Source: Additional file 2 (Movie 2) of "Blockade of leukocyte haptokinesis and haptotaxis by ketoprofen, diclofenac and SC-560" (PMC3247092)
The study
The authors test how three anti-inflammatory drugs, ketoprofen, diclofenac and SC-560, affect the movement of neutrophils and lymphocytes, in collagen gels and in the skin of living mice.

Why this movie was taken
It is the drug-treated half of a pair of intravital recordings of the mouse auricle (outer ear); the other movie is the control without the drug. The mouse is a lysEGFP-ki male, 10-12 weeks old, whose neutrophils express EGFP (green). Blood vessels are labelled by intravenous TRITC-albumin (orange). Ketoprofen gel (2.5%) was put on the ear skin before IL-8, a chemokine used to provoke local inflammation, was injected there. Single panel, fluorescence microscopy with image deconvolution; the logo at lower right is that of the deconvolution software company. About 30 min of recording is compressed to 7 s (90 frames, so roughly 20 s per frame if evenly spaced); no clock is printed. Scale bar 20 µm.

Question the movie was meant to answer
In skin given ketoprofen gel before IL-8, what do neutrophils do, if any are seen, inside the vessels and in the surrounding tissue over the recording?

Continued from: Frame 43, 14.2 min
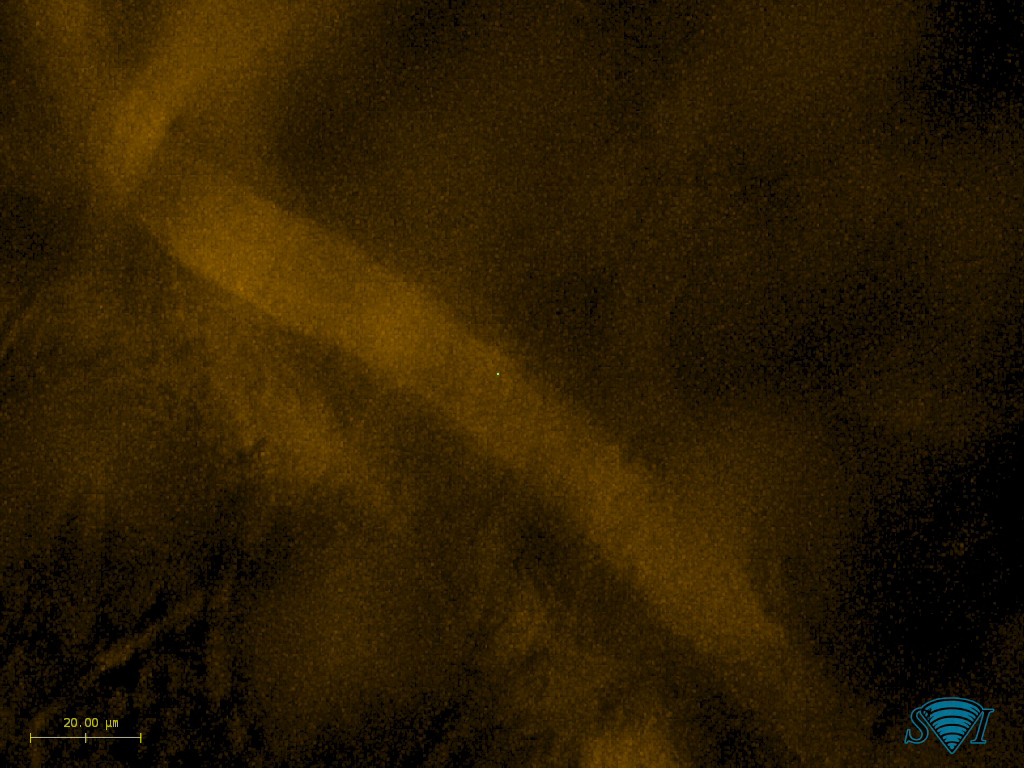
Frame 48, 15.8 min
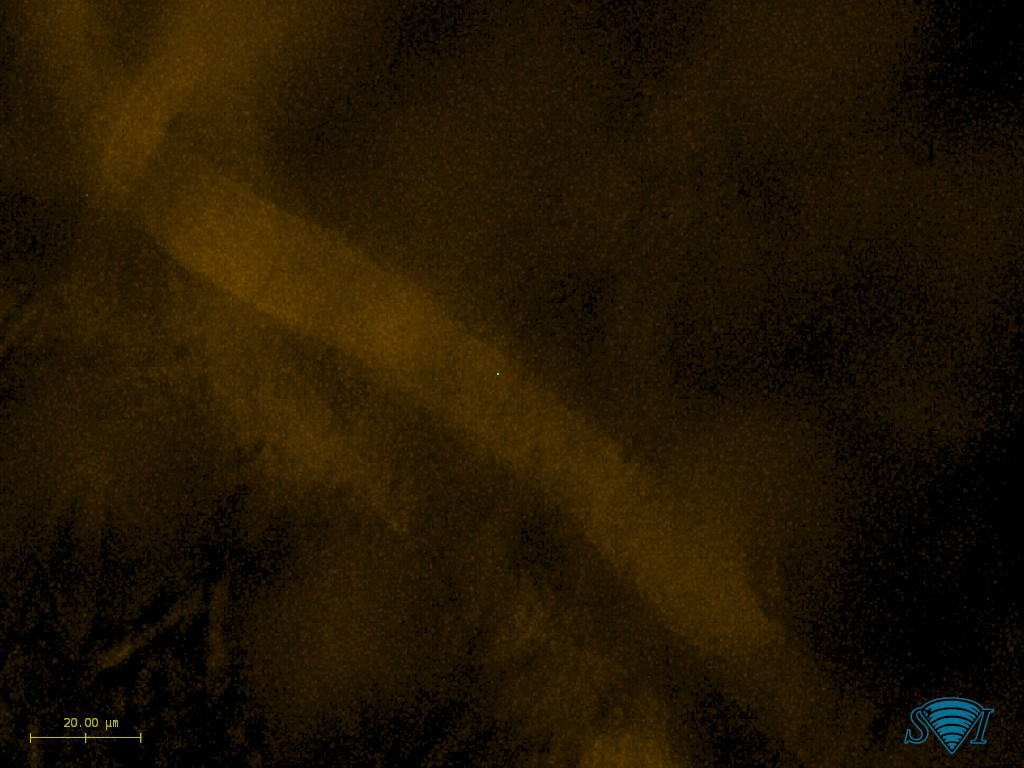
A neutrophil-like cell shows in the joining branch at 14.8 min, but nothing demonstrates how long it stays. Its EGFP body is about 20 µm long and stretched along the vessel; 15.2 min repeats the same image, so it does not show persistence. At 14.5 min a compact cluster about 6 µm long sat at the outer edge of the junction, some 13 µm away. One cell covering that distance in under half a minute would be fast for crawling and very slow for rolling, so two cells are at least as likely. The branch site lies within about 5 µm of earlier bodies there, so a cell held near the junction and intermittently in focus, or repeated slowing of different cells, would fit.

In the dermis, a cluster about 6 µm long at 14.5 min lies almost exactly where the larger one lay at 11.1 min. This strengthens the case for a stationary perivascular source, perhaps a macrophage. Two more small clusters at 14.8 min lie near the junction and farther into the dermis; the second is where signal showed at 7.1 min.

At 15.5 and 15.8 min all these signals are undetectable, but so are the weak specks, so their loss does not show neutrophils leaving. The later albumin dimming is shared by plasma and tissue, with venule calibre unchanged.

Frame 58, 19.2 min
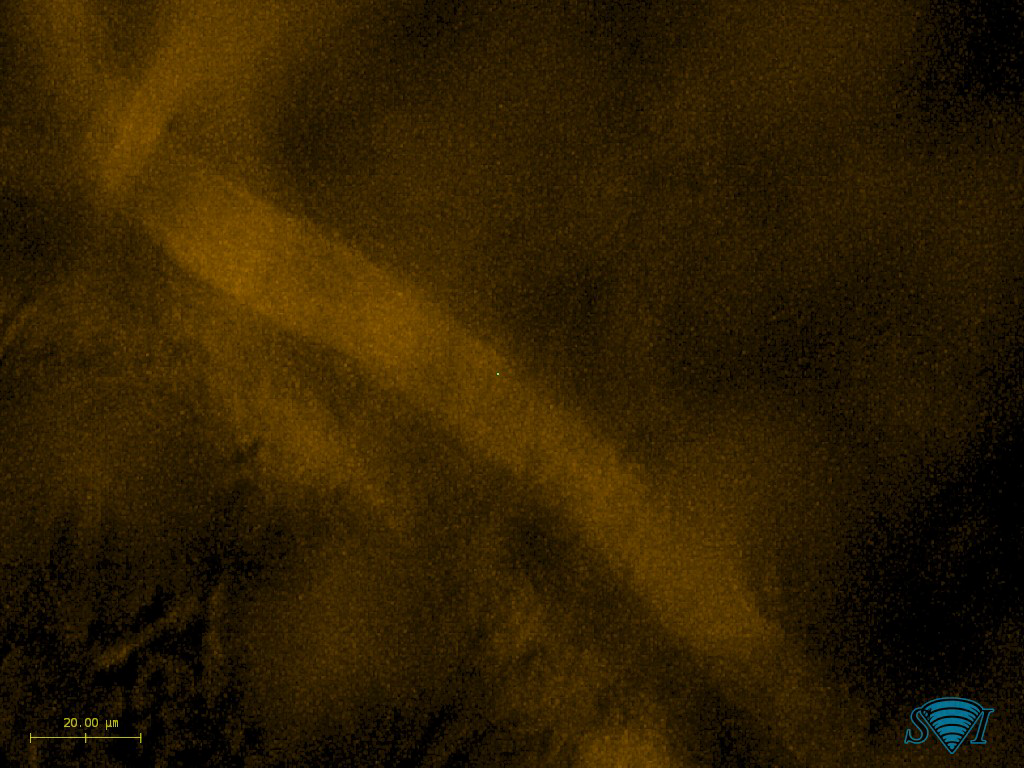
Neutrophil-sized cells show at the vessel junction at 18.2 and 18.9 min, but none is seen crossing the endothelium or moving through the dermis. At 18.2 min a dense, two-lobed EGFP signal about 14 µm long could be one irregular cell or two touching cells. Looser groups over the middle of the venule could be out-of-focus cells in the blood. At 18.5 min every EGFP source, including the weak dermal specks, is undetectable, so departure cannot be inferred. At 18.9 min the specks return with a narrow streak about 10 µm long at the junction edge, roughly 7 µm from the earlier body. A neutrophil elongating or crawling along the wall would fit, but a second cell would look the same.

Signal marked this area at 13.5 and 14.5 min, and a thin trail lay beside it at 16.9 min. Repeated detection suggests a cell held at the wall or perivascular, or successive neutrophils slowed at one site.

A compact cluster about 9 µm long also appears in the dermis at 18.9 min, some 20 µm outside the venule wall. It was not seen at 18.2 min when weak specks were detectable, but no path connects it to the vessel, so it is a candidate and not a demonstrated migrating neutrophil. By 19.2 min all EGFP is again undetectable.

TRITC-albumin is dimmer at 18.2 min, arguing against simple bleed-through, and recovers by 19.2 min with venule calibre unchanged. Visible recruitment remains sparse; ketoprofen's role still needs the control.

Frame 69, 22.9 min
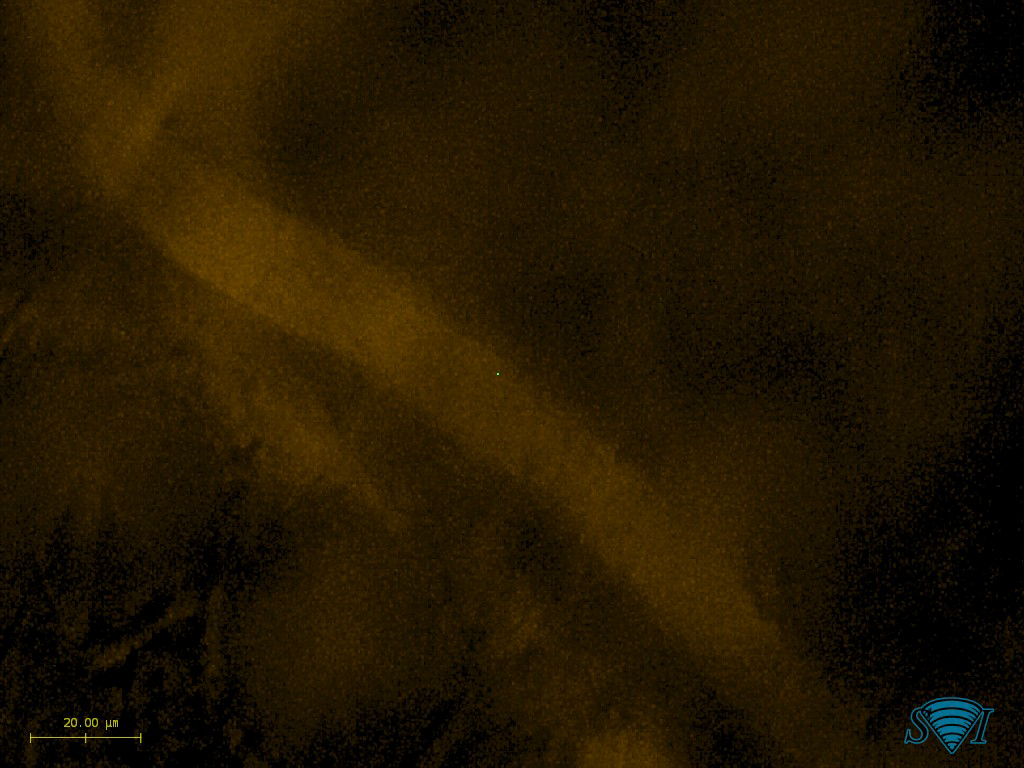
A neutrophil probably touches or passes close to the venule wall at 21.6 min, the first compact candidate in the main venule itself, but it is not seen to stay, crawl or enter the dermis. Its EGFP cluster, about 6 µm across, lies just inside the plasma-filled lumen at one wall, some 30 µm from the junction. No signal marks that spot at 20.6 min, and none remains by 22.2 min while TRITC-albumin is still bright. Rolling or a short selectin tether would fit. A cell attached there but only intermittently detected remains possible, because weak dermal specks also appear at 21.6 min and mostly fade.

A few faint specks lie outside the wall at 22.2 min, about 18 µm away. They are too sparse to be a cell body, and nothing connects them to the cluster, so they do not show transmigration.

Albumin brightens and then dims in plasma and tissue together, with venule calibre unchanged. Durable recruitment remains undetected, and ketoprofen's role needs the control.

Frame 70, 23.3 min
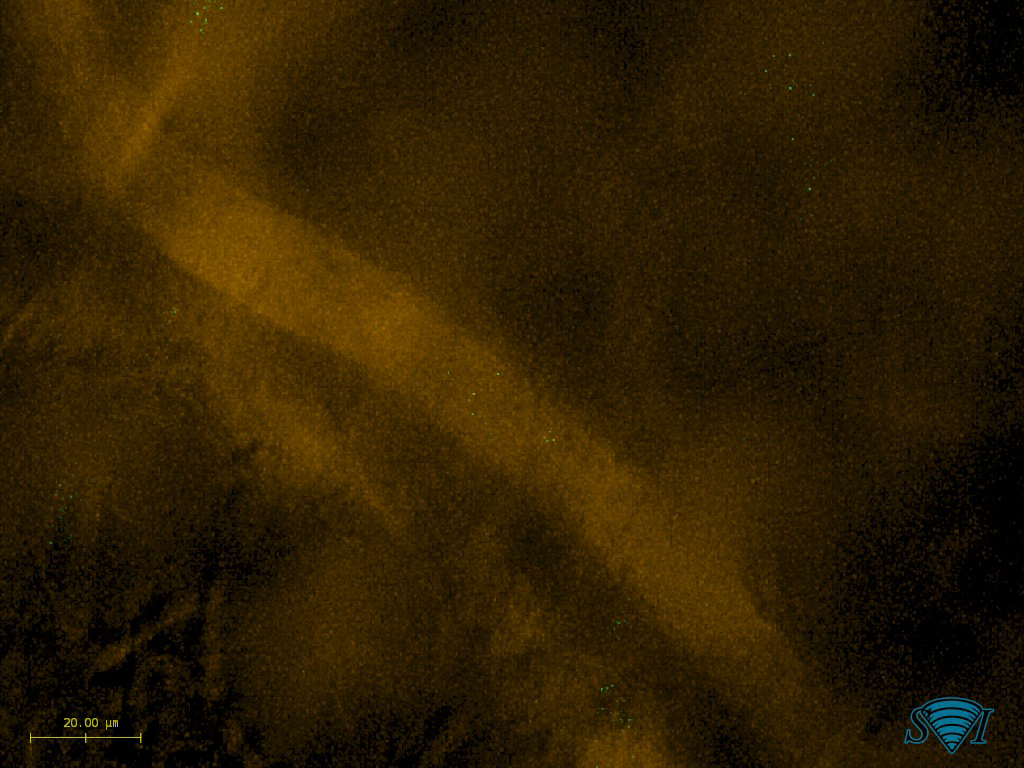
No neutrophil has visibly arrested in the venule or entered the dermis. Sparse EGFP specks return together in the dermis, over the mid-venule and near the vessel at the lower edge of the field, but none forms a compact cell body. Arrival of separate cells at all these places within about 20 seconds is unlikely, so weak stationary sources crossing the detection threshold remain the better explanation. The group in the upper joining branch, about 5 µm across, is cut off by the field edge; it could be part of a passing neutrophil, but is too sparse to count as one.

TRITC-albumin brightens in plasma and tissue together, and the venule keeps its calibre, so neither leakage nor dilation is shown. A narrow streak of plasma stands out more sharply in the branch beside the junction, perhaps from a slight focal shift or plasma redistributed around unlabelled blood cells. Recruitment still looks sparse, without isolating ketoprofen's effect.

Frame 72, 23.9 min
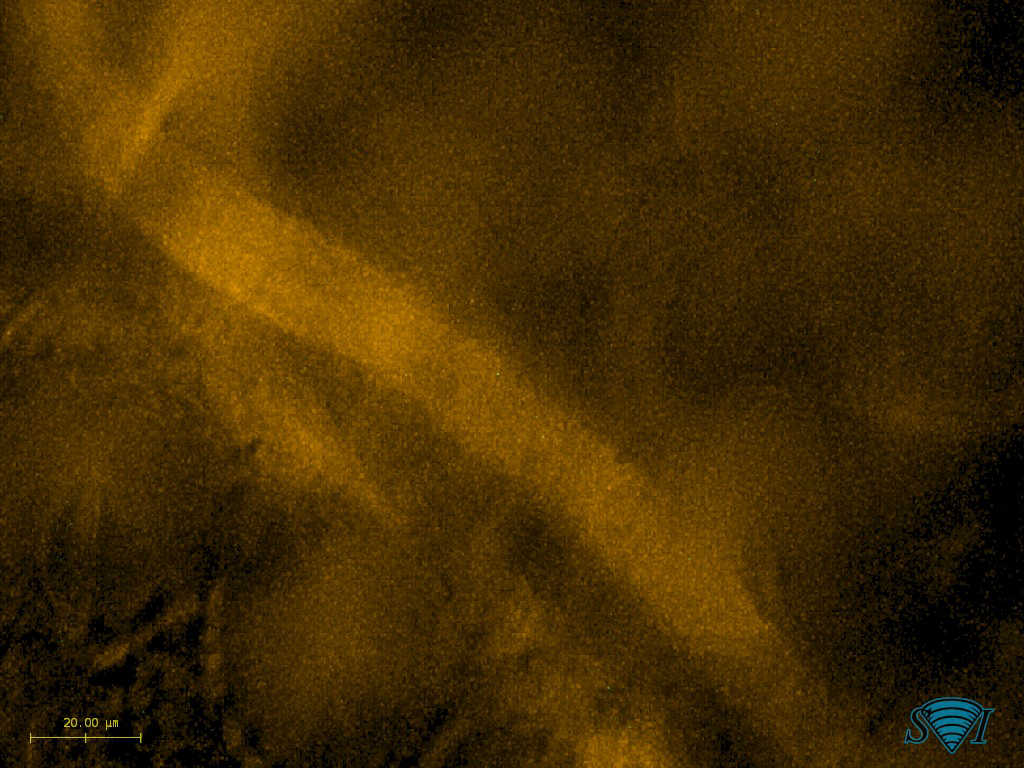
No neutrophil is visibly rolling, arrested or in the dermis at 23.9 min, so no recruitment step has advanced. The sparse EGFP specks over the mid-venule, in the dermis and near the lower vessel disappear together within about 40 seconds, leaving essentially only the fixed artefact. Cells at separate sites would be unlikely to leave at once, which again favours weak sources falling below detection. The group in the upper joining branch goes with them, so its loss does not show a neutrophil passing on.

TRITC-albumin brightens in plasma and dermis over the same interval, so a general drop in illumination cannot explain the EGFP loss. Stronger albumin signal might mask weak EGFP over the lumen, but specks also vanish from darker dermis. The venule keeps its calibre and stands out clearly, giving no sign of leakage or dilation. Durable adhesion remains undetected, without showing that ketoprofen is the cause.

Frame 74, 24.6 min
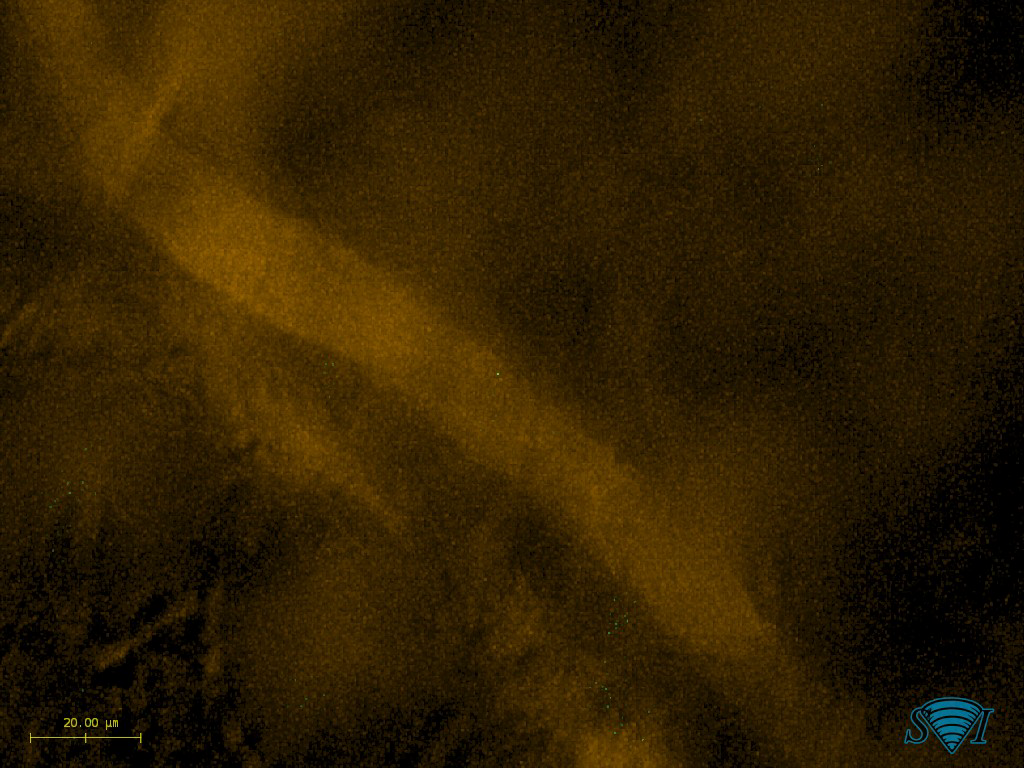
No neutrophil is visibly rolling, arrested or in the dermis by 24.6 min, so recruitment has not advanced. Faint EGFP specks reappear in the dermis flanking the venule, and sparsely between the venule and the vessel at the lower edge of the field. They were absent at 24.3 min, and none forms a compact cell body. Their return in several places within about 20 seconds again suggests weak stationary sources crossing the detection threshold more than separate cells arriving, although dim, out-of-focus cells cannot be excluded.

TRITC-albumin dims in plasma and dermis together as the specks return, the reverse of the preceding interval. Weak EGFP may therefore be easier to detect when albumin is dim, but specks also appeared as albumin brightened at 23.3 min, so this relationship is not consistent. The venule keeps its calibre and outline, giving no sign of constriction or leakage. The continued lack of durable adhesion fits weak recruitment under ketoprofen without establishing the drug as its cause.

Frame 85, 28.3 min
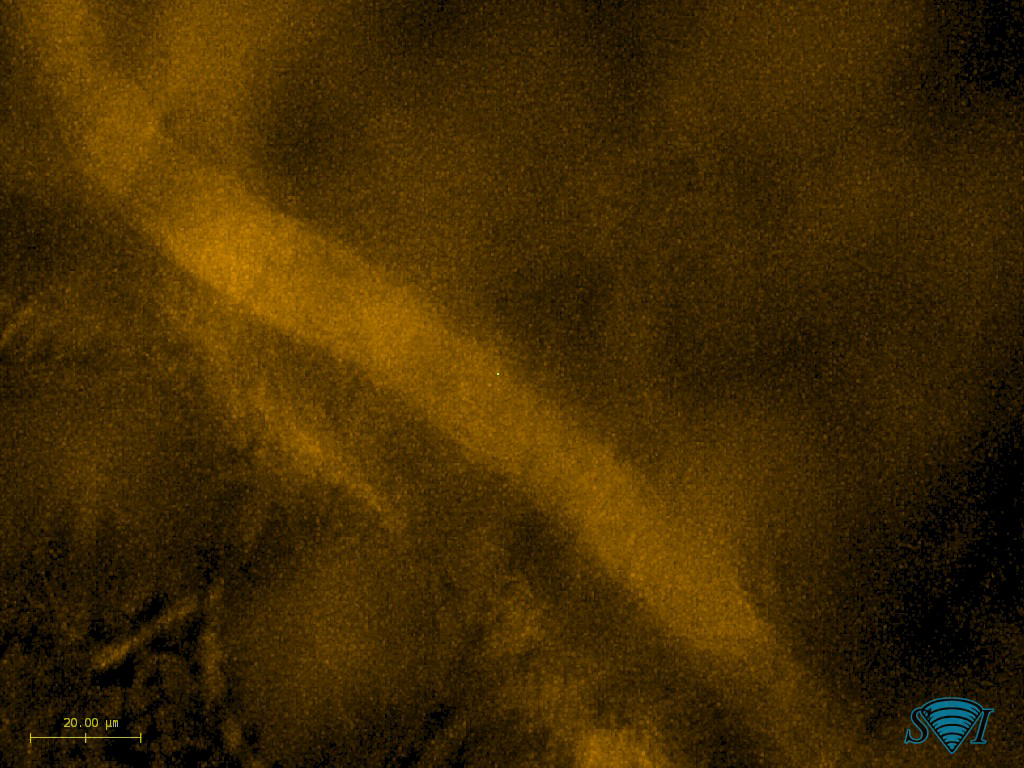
No neutrophil is visibly rolling or arrested between 24.6 and 28.3 min, so recruitment has not advanced near the end of the recording. Weak EGFP specks just outside the venule and near the vessel at the lower edge recur at nearly the same tissue sites between 24.9 and 26.0 min. They vanish together by 26.3 min and do not return. Fixed weak sources explain this better than neutrophils, which would be expected to shift if they were crawling.

The exception is a small, denser cluster about 4 µm across in the dermis beside the junction at 25.6 min, absent from the images before and after. It lies within about 2 µm of a cluster seen at 14.8 min, once the slow sideways drift of the tissue is allowed for. A stationary cell intermittently detected, perhaps a macrophage, therefore fits better than a new arrival, although the edge of a passing neutrophil remains possible.

TRITC-albumin brightens in plasma and dermis together by 28.3 min, with venule calibre and contrast kept, so neither leakage nor dilation is evident. The neutrophil candidates remain few and brief, and none is seen crossing the wall. That fits suppressed recruitment under ketoprofen, but a slow IL-8 response, few neutrophils reaching this venule, or poor EGFP detection would look similar without the control.

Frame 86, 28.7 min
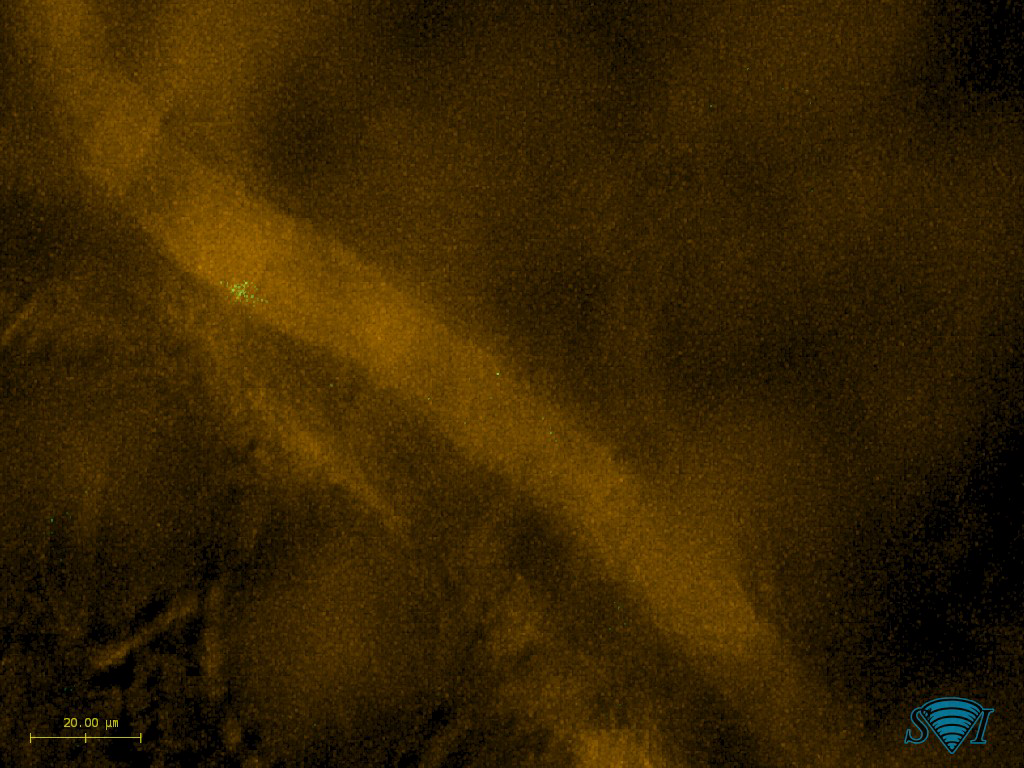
A neutrophil probably touches or passes close to the venule wall at 28.7 min, but this single appearance shows neither firm arrest nor crossing. Its EGFP signal forms a cluster about 8 µm long with a denser core, at the edge of the plasma-filled lumen, where nothing was detectable some 20 seconds earlier. Only a few isolated specks appear elsewhere, so a field-wide change in EGFP detection is a weak explanation. Rolling or a brief selectin tether would fit.

The cluster lies roughly 30 µm from the junction, much as the candidate at 21.6 min did. A cell held at the wall or just outside it, and only intermittently detected, therefore remains possible, as do separate neutrophils touching the same stretch of endothelium.

TRITC-albumin dims in plasma and dermis together while venule calibre holds, so neither leakage nor constriction is shown. Visible recruitment stays sparse, and ketoprofen's role still needs the control.

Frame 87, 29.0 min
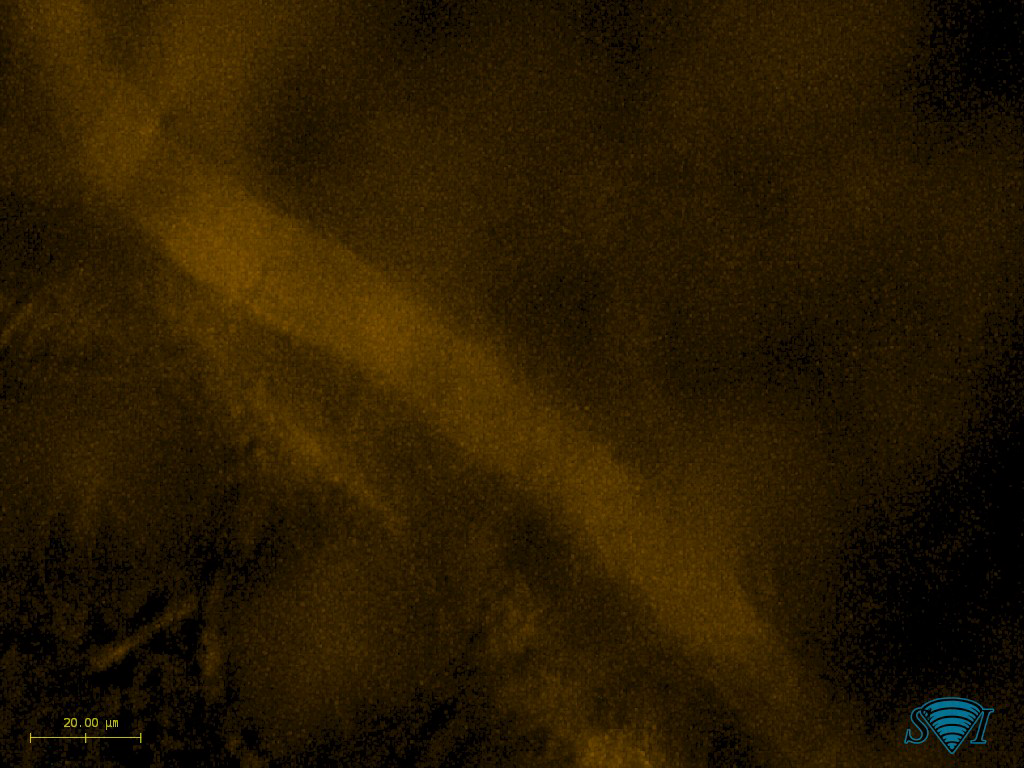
No neutrophil is detectable in the venule, its branches or the dermis at 29.0 min, so the candidate at the venule wall shows no persistence. Its EGFP cluster is gone about 20 seconds after it appeared, with no comparable signal further along the wall or in the adjacent tissue. A rolling or briefly tethered cell carried off by flow would fit. A neutrophil still held at the wall could nevertheless be hidden, because all the weak tissue sources are also undetectable and they have come and went as a group throughout. The fixed detector speck has vanished too, but that says little about cells: it was also missing at 14.5, 14.8 and 21.6 min, when EGFP-positive bodies were clearly visible.

TRITC-albumin dims further in plasma and dermis together, while the venule keeps its calibre and outline, giving no sign of leakage or constriction. The recording therefore nears its end without demonstrated firm adhesion or transmigration, consistent with weak recruitment under ketoprofen but not proof of the drug's effect.

